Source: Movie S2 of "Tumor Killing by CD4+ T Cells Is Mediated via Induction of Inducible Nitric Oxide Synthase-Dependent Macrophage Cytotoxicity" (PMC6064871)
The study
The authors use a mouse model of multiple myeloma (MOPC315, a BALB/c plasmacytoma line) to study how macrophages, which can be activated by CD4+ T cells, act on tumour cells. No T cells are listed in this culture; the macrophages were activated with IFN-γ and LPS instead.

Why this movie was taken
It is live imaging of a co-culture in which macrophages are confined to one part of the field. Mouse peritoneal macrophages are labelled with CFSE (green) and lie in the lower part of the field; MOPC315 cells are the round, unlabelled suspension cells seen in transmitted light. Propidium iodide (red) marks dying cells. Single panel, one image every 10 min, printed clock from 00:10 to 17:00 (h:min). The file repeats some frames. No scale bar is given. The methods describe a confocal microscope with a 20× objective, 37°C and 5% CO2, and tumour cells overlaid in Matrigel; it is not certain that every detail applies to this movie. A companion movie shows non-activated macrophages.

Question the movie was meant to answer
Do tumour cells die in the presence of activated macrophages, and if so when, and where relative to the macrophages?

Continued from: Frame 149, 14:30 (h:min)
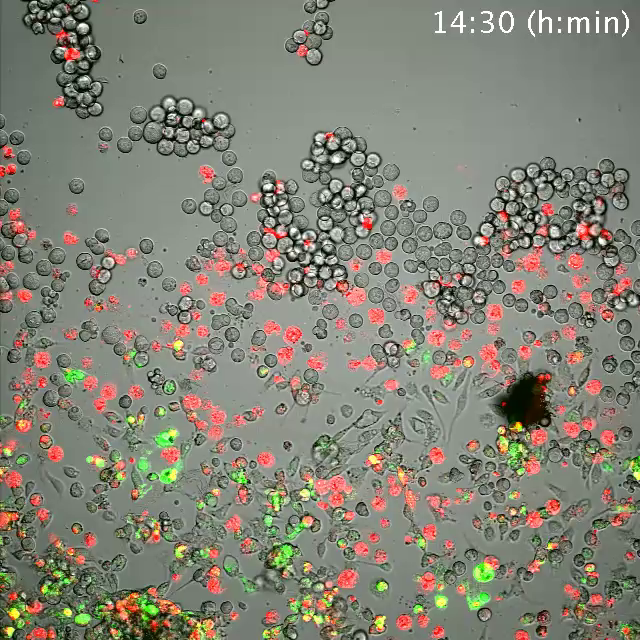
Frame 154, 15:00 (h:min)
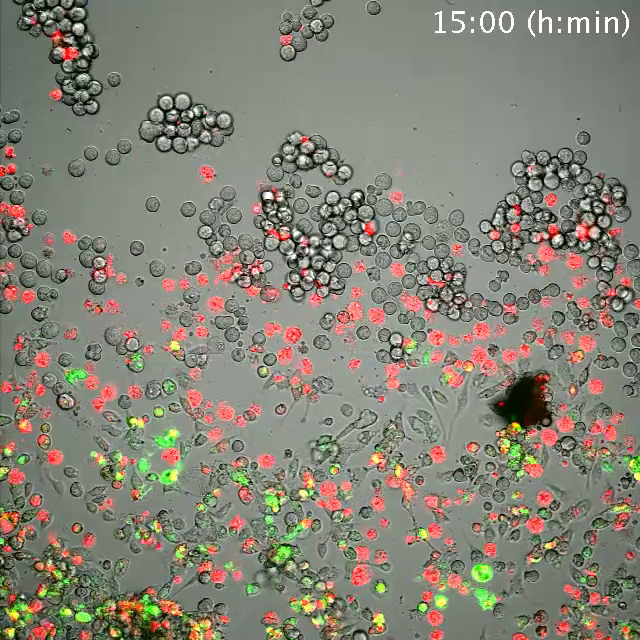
Outer-band myeloma cells are now entering the pre-lytic stage, while few new membrane failures can be traced securely. Among the flat, mostly smooth cells between the central and right-hand stacks, a swollen, irregular cell stands out at 14:40 and a coarse, lobulated body at 14:50. Both exclude propidium iodide, and granular or lobulated cells remain there at 15:00. Drift prevents one-to-one tracking, but death-associated shape change probably extends beyond the visible macrophage edge. A diffusible product such as nitric oxide, hidden adherent cells or background death could each explain this.

In the chain of smooth cells joining the band, a positive body appears by 15:00, but a nearby corpse shifts at the same time, so it may be overlap rather than lysis.

Near the debris, the corpse and CFSE-labelled piece seen earlier overlap as one double-positive body, then partly separate again by 15:00, strengthening the case against ingestion there. Left of the central band, corpses and tumour cells gather into a stack, concentrating existing dye signal. Distant clusters stay mostly dye-negative.

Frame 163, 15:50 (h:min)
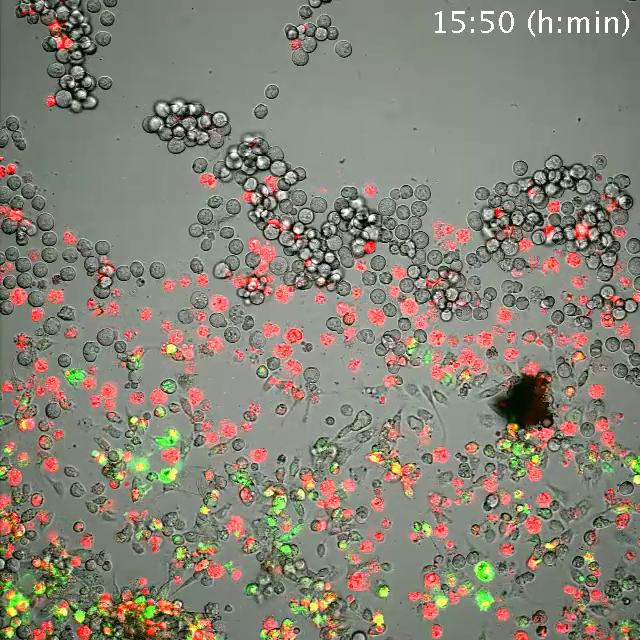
Membrane failure now follows the swelling seen in the outer band. Among the flatter myeloma cells between the central and arched stacks, where pale, granular cells still excluded propidium iodide at 15:00, a group of large, pale positive bodies appears by 15:10 and persists to 15:50. The match of place and precursor shape makes local lysis likely, although drift blocks one-to-one tracking. This strengthens the case for killing beyond the visible macrophage edge, whether by a diffusible product such as nitric oxide or by hidden adherent cells. Many smooth neighbours still exclude dye.

Above the central band, the cluster that joined earlier swings round onto the band's other limb, and the second, mostly intact cluster touches that limb by 15:40, so live cells are still reaching the band. Positive bodies also gather beside the neighbouring stack, largely by rearrangement.

Deep in the territory, an irregular CFSE-bright macrophage becomes compact and round. Retraction, detachment or injury could each explain this; it gains no obvious propidium iodide.

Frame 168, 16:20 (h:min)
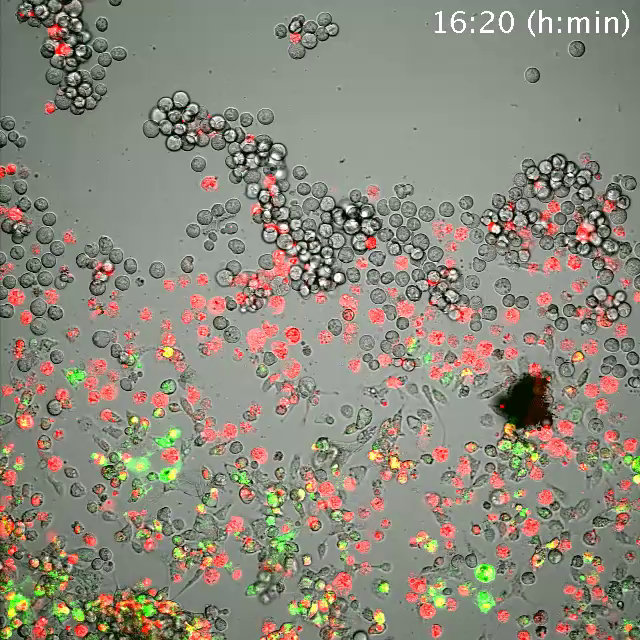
Myeloma cells at the macrophage border are still crossing from damage to membrane failure. Beside the debris, a pale, granular cell that excluded propidium iodide at 15:50 gives way almost in place to a swollen, dye-filled body by 16:00, which remains to 16:20. The last step is therefore still fast at this late stage. Below the debris, beside the CFSE-labelled clump, large positive bodies also become more prominent, but crowding prevents separating new lysis from rearrangement. Likewise, a corpse group below the central band probably grows largely by gathering.

Between the outer stacks, the pale positive group persists without growing while many neighbours remain smooth and dye-negative, so this death is patchy. The second mostly intact cluster stays linked to the central band, and a few smooth single cells drift through the far region. Survival there keeps the macrophage-side bias and argues against uniform culture failure. The compact CFSE-bright macrophage still shows no obvious propidium iodide, so its rounding has not visibly progressed to lysis.

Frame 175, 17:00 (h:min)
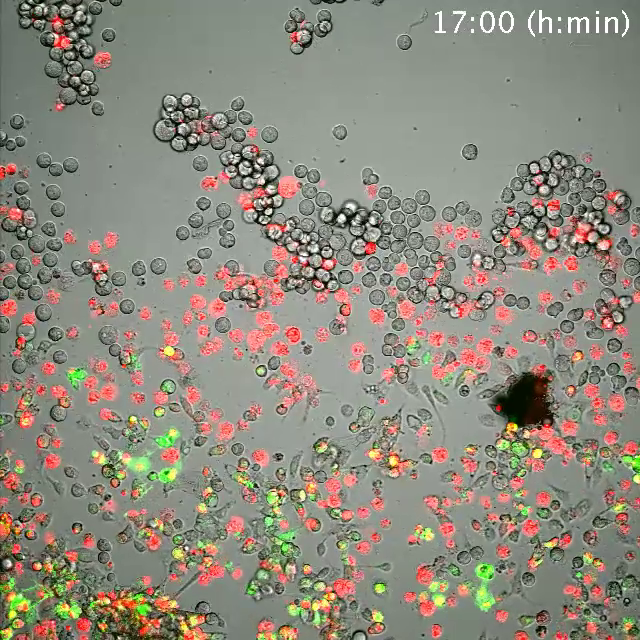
Myeloma cells are still dying at the end of the recording, both beside macrophages and at the band's outer side. Among thin spread cells below the central band, a granular, lobulated cell that excluded propidium iodide through 16:50 is stained by 17:00, nearly in place, so the final membrane failure remains fast. Beside the chain on the band's outer side, a large, pale positive body appears at 16:50 where almost no dye lay 10 min earlier. Local lysis is likely, but its stacked precursor is not securely traceable. A diffusible product such as nitric oxide, hidden adherent cells or background death could explain it.

A positive body also appears beside a distant cluster by 16:50, where drift cannot be excluded. Many outer cells still look smooth and dye-negative. Over the whole movie, death rises after several hours among the macrophages and then extends into the band. By now dye covers roughly a fifth of the cell area among the macrophages, about a third along the border, where corpses also collect, and only about a twentieth far away. In the companion culture with non-activated macrophages, dye-positive bodies instead became fewer, which supports killing that depends on activation. Contact and short-range soluble killing remain unseparated, and engulfment unresolved.

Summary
MOPC315 myeloma cells share the dish with activated peritoneal macrophages confined to one side. At 00:10 nearly all tumour cells exclude propidium iodide, even those touching macrophages. Over the next hours they stick together and drift into clusters and a stacked band outside the macrophage border, with little death.

Altered cells appear around 04:30, and one at the border takes up dye slowly from about 04:40. Death rises among the macrophages from about 07:00–08:00, and dye-positive area there grows about tenfold between 06:20 and 11:30, then levels off for about an hour before climbing more slowly. The border follows from about 09:00. The outer band gains from about 10:20 and continues to gain late, while distant clusters stay mostly intact.

Many dying cells become granular or lobulated before dye entry, which fits apoptosis followed by secondary lysis; others swell and pale first, so primary lysis is not excluded. The slow onset probably reflects accumulating damage, perhaps from nitric oxide or TNF, which the movie does not measure. In other work, an iNOS inhibitor abolished the MOPC315 growth inhibition caused by IFN-γ/LPS-activated macrophages (PMC5662546). Corpses accumulate without resolved engulfment.

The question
Largely answered. Tumour cells do die alongside activated macrophages: about 20 dye-positive bodies at 00:10 become about 110 by 09:10, 180 by 12:00 and nearly 290 by 17:00, some of which may be macrophages. In the companion culture with non-activated macrophages, a larger starting number (about 80) falls to about 20. Activation therefore probably matters, although the two fields differ in tumour-cell density, macrophage labelling and initial debris, and each is a single example.

Death starts among macrophages. Dye covers a tenth of cell area there and at the border from about 10:10, in the inner band by 11:40–12:10, and at its outer side only around 16:40. At 17:00 it covers roughly a fifth of cell area among macrophages, a third along the border and a twentieth far away. The best local evidence is nearly in-place dye entry at 10:00–10:40 and 15:50–16:00. Drift and stacking blur where some outer cells died. Contact killing and short-range soluble killing remain unseparated.

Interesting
1. Dye entry has two speeds. A lobulated group above the debris excludes dye from 10:40 to 11:50 and stains by 12:00, and many other cells fill within 10–20 min; a pale, swollen cell at the border instead brightens gradually from 04:40 to about 09:00. Propidium iodide probably reports death late, and perhaps two death routes coexist. Moderately sure; test with a caspase-3/7 reporter and annexin V, with and without caspase inhibition.

2. Macrophages may be dying too. The share of CFSE-labelled area that also carries propidium iodide rises from about 1% to 50%, about twice what chance overlap would give at the end, whereas it stays at 2–5% with non-activated macrophages. Activated macrophages may be injuring themselves, for example through nitric oxide, or may carry or be covered by corpses; at least one double signal came apart. The trend is clear, its cause uncertain; test with z-stacks, separately labelled tumour cells, macrophages cultured alone and an iNOS inhibitor.

3. Death spreads outward over hours but patchily, leaving smooth cells beside corpses, and thin adherent processes show beneath the band. Either a product diffuses out and cells differ in sensitivity, or hidden macrophages reach them, or corpses drift outward. In another system, peritoneal macrophages lysed L929 cells across a membrane, without contact (PMC4449231). Low confidence here; test with a stable macrophage membrane label, a permeable barrier, and iNOS or TNF blockade in immobilised tumour cells.

